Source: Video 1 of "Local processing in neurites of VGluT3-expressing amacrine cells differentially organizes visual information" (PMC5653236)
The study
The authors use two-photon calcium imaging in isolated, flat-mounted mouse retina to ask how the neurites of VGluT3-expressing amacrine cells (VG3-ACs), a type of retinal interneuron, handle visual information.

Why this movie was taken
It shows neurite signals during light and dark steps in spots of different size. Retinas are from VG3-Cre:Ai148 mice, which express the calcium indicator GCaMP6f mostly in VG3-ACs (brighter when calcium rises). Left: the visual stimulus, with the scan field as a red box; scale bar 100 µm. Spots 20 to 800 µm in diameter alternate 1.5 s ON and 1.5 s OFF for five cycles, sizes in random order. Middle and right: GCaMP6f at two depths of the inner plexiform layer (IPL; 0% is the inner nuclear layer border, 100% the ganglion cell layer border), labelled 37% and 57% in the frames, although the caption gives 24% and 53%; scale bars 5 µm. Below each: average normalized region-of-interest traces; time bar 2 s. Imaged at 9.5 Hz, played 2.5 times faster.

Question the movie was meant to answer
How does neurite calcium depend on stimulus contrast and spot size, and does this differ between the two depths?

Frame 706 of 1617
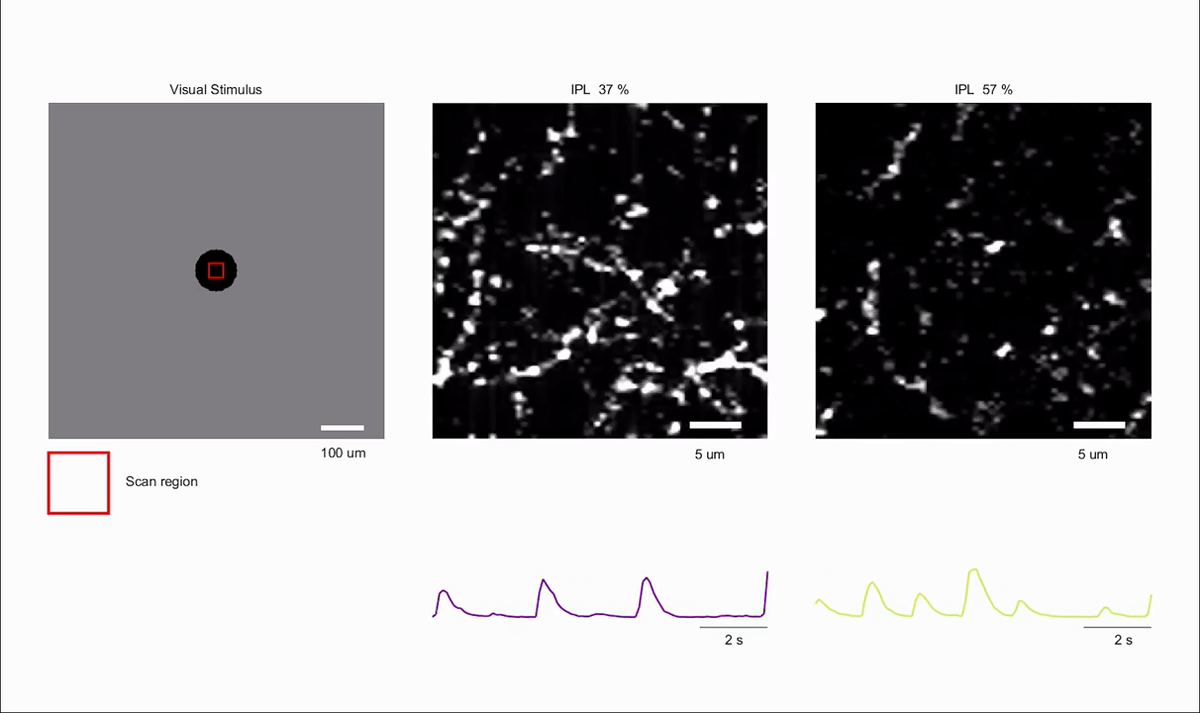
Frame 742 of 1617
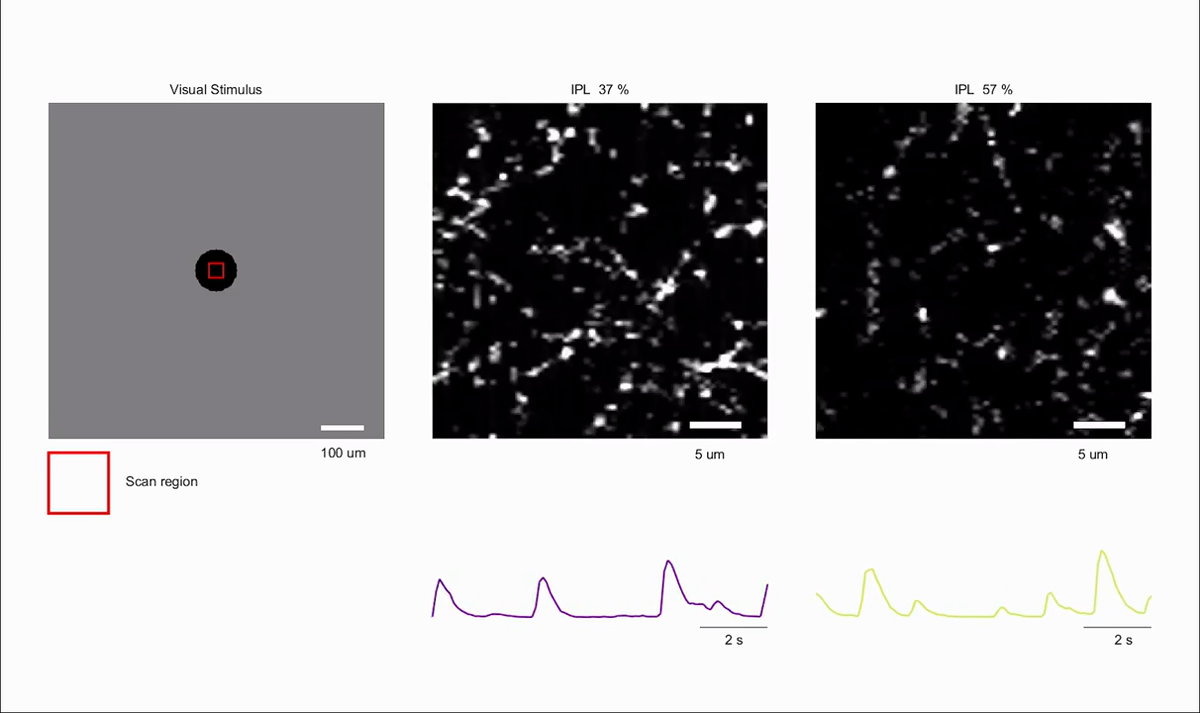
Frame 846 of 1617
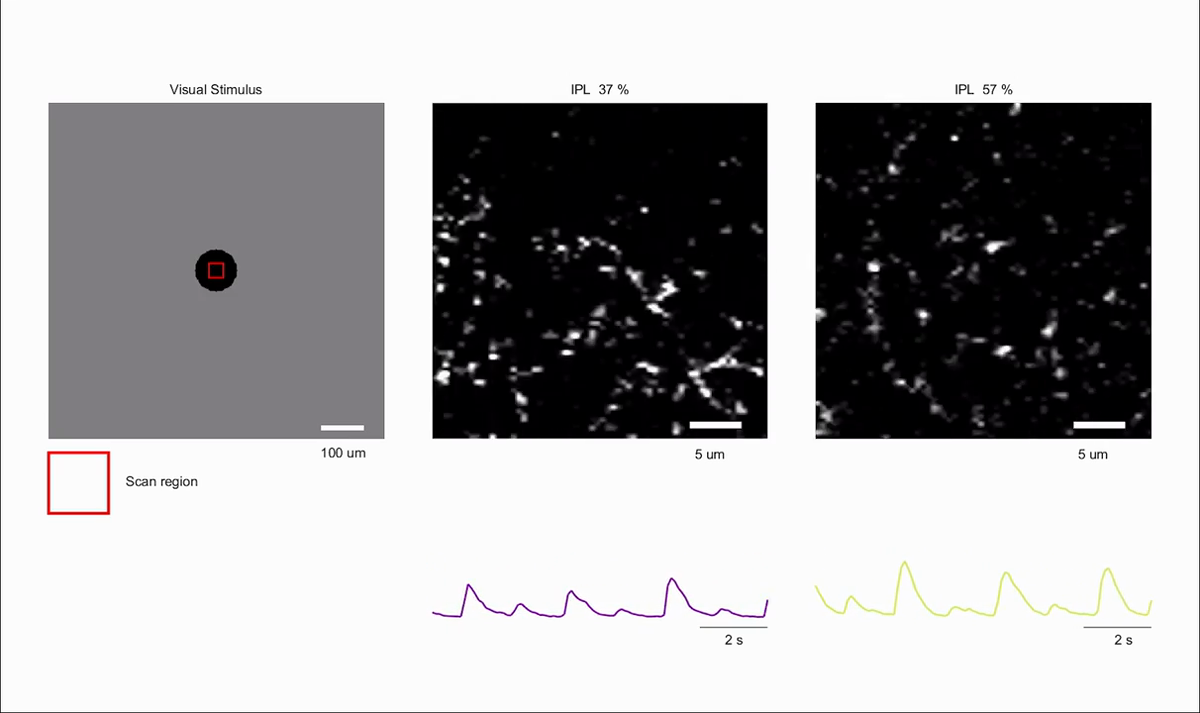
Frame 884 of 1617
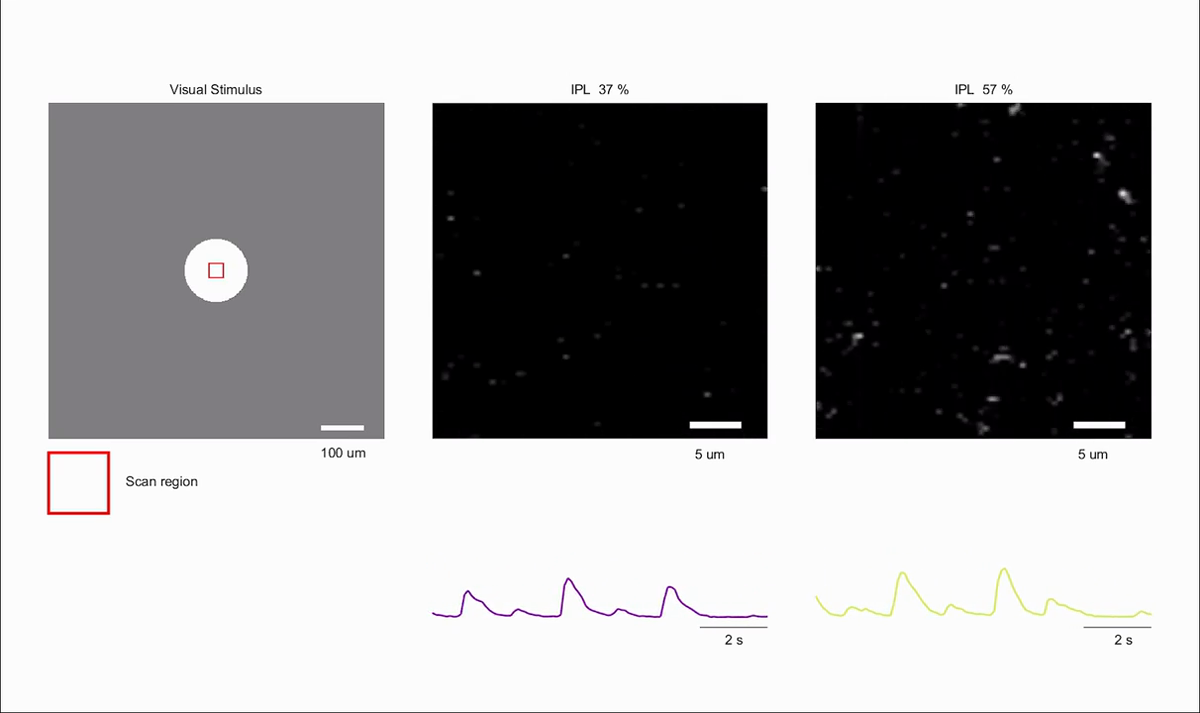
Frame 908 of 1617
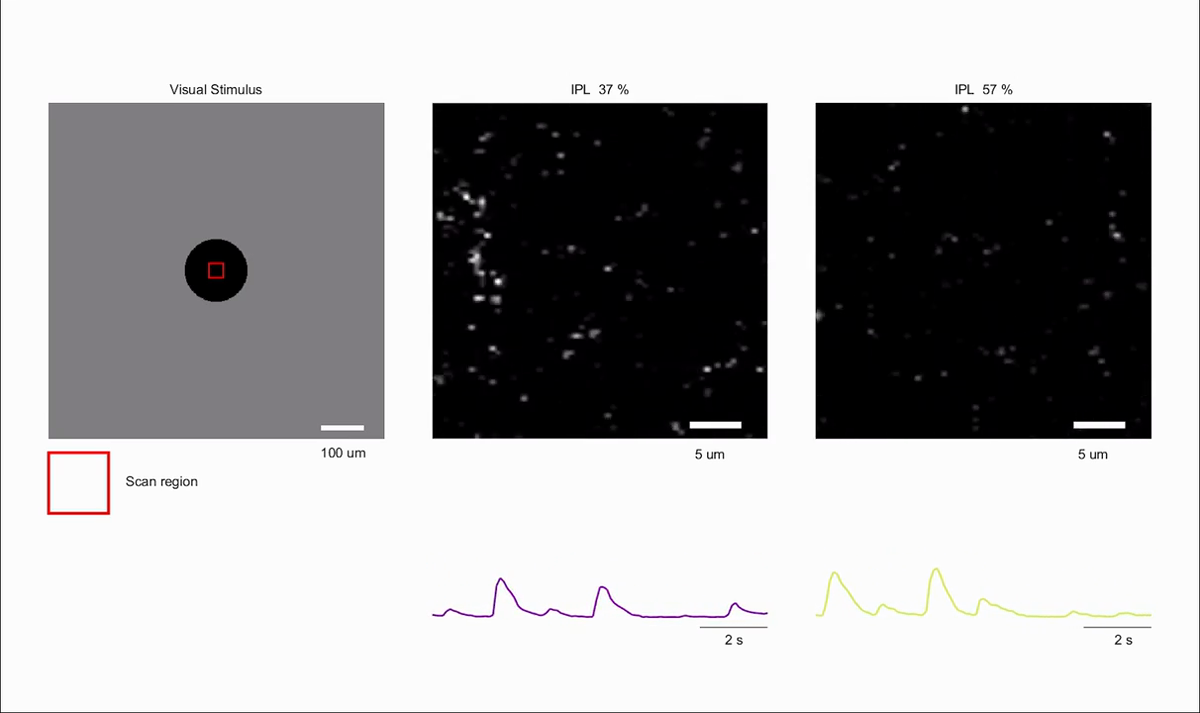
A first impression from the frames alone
Enlarging the spot from 100 to 200-400 µm nearly abolishes neurite calcium at both depths. Seen: averages fall at 150 µm, are tiny at 200 µm and almost flat at 400 and 800 µm, even for full black-white reversals. Inference: neurites are tuned to small objects, with amacrine inhibition before or after the bipolar synapse the likely cause. Sizes were shown in random order according to the background, so cumulative rundown is unlikely. Near-complete silencing at 400 µm implies that global luminance change is almost removed from these neurites' calcium output.

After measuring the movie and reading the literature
Retinal amacrine neurites fall silent for large spots
In this mouse retinal interneuron, calcium signals in the fine branches are strong for flashing spots about 50-100 µm wide and fall to a few percent for nearly every branch region when the spot is 400 µm or larger, as the source paper itself reports.

Two limits come first. No movie here tests the cause of the suppression, and the true order of spot sizes cannot be recovered, because the movie has been re-sorted from small to large.

VG3 amacrine cells are interneurons thought to report small moving objects. The first reader saw their neurite calcium collapse as a flashing spot grew from 100 to 200-400 µm, and suggested inhibition as the cause.

The collapse is real. In the outer plane the response to darkening was 22 grey levels at 100 µm, 5.8 at 150, 0.8 at 200 and nothing at 400 or 800. In the inner plane the response to lightening was 19, 9.9, 2.3, 0.8 and 0.5. At 400 µm, 99 of 99 responsive outer OFF blocks and 98 of 101 inner ON blocks fell below a quarter of their small-spot response. The weaker polarity is less clear: 87 of 87 inner OFF blocks, but only 33 of 46 outer ON blocks, whose responses are close to the measuring floor. At 200 µm the loss is partial in 19 of 101 inner ON blocks. 'Nearly abolished' therefore fits 400 µm better than 200 µm.

Rundown is the obvious worry. Methods state a random order for each field, and responses do not fall steadily over cycles at 100 or 400 µm. In Video 3, six of six centre motions gave 7-17 grey levels while six of six alternating global motions gave at most 1.6. Centre responses there did decline over trials, so some adaptation exists, but it cannot explain alternating silence.

The best explanation is strong surround suppression. At the soma of the same cells, Kim et al. found combined pre- and postsynaptic surround inhibition, and TTX removed the suppression by global motion and wide bars. That this inhibition silences neurite calcium is an inference.

The source paper already says this. It states that at all depths only spots below 400 µm evoked calcium transients, citing this movie, and that surrounds are strong across the arbor. Fig. 2A plots the tuning, and a supplement gives median selectivity of 0.97 and 0.95. The remaining supplements opened show no further size series.

One detail departs from silence. A single process in the inner plane kept its ON response at 400 µm but not at 200 or 800 µm. The published index distribution has such a tail, and sparse ganglion-cell labelling is acknowledged, so it cannot be assigned to a VG3 neurite.

The observation is confirmed, the mechanism remains inferred, and the main result belongs to the paper. Interest is low.

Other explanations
1. Cumulative rundown or bleaching, about 2%. For: large spots come last in the movie, and Video 3 centre responses do decline from 17.2 to 7.3 over six trials, so some adaptation or rundown exists. Against: Methods state random size order per scan field; 20 µm, shown first, also gives almost nothing; no steady decline over cycles at 100 or 400 µm; Fig. 2A shows the same at the soma and six depths; Video 3 global silence alternates with live centre responses. 2. Focus or z drift, about 1%. Against: series with z displacement were rejected, the fall is graded at both depths, and one process in the same plane still responds at 400 µm. 3. Display scaling or clipping, about 1%. Against: plotted traces agree. 4. Stimulus light in the detector, for the small ON residual only, about 30%. For: diffuse and lasting through the white phase at 800 µm. Against: filters are stated to block the 385 nm light, and at 400 µm it is concentrated in one process.

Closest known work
PMC5653236 (source, opened): same movie, same result, same inference of strong surrounds; nothing in the main claim is left as new. PMC4467229 (Kim et al. 2015, passages opened): same cells at the soma, depolarize to small and hyperpolarize to large spots through pre- and postsynaptic surround inhibition; differs in being somatic voltage and current, not neurite calcium. PMC10997783 (Friedrichsen et al. 2024, passages opened): neurite calcium plus connectomics, describes surround-inhibited ON/OFF drive and cites the source. Lee et al. 2014, Kim and Kerschensteiner 2017 and Chen et al. 2017 are cited in these papers but were not found in the collection and not opened.

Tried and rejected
First panel crop included frame borders and gave a wrong diameter trace and offset; replaced. Nominal sizes used for 20 and 50 µm because the red box distorts the measured area. Negative 50 µm ON values at 37% arise because the preceding OFF transient had not decayed. Block ratios up to 2.83 came partly from blocks with almost no small-spot response; with a minimum reference of 3 grey levels, 2 of 101 remain at or above half at 400 µm. Rundown by presentation order: not testable in the re-sorted movie. Cause of suppression: not testable without drugs or a glutamate sensor. Residual ON signal at 400-800 µm: near floor, not pursued.

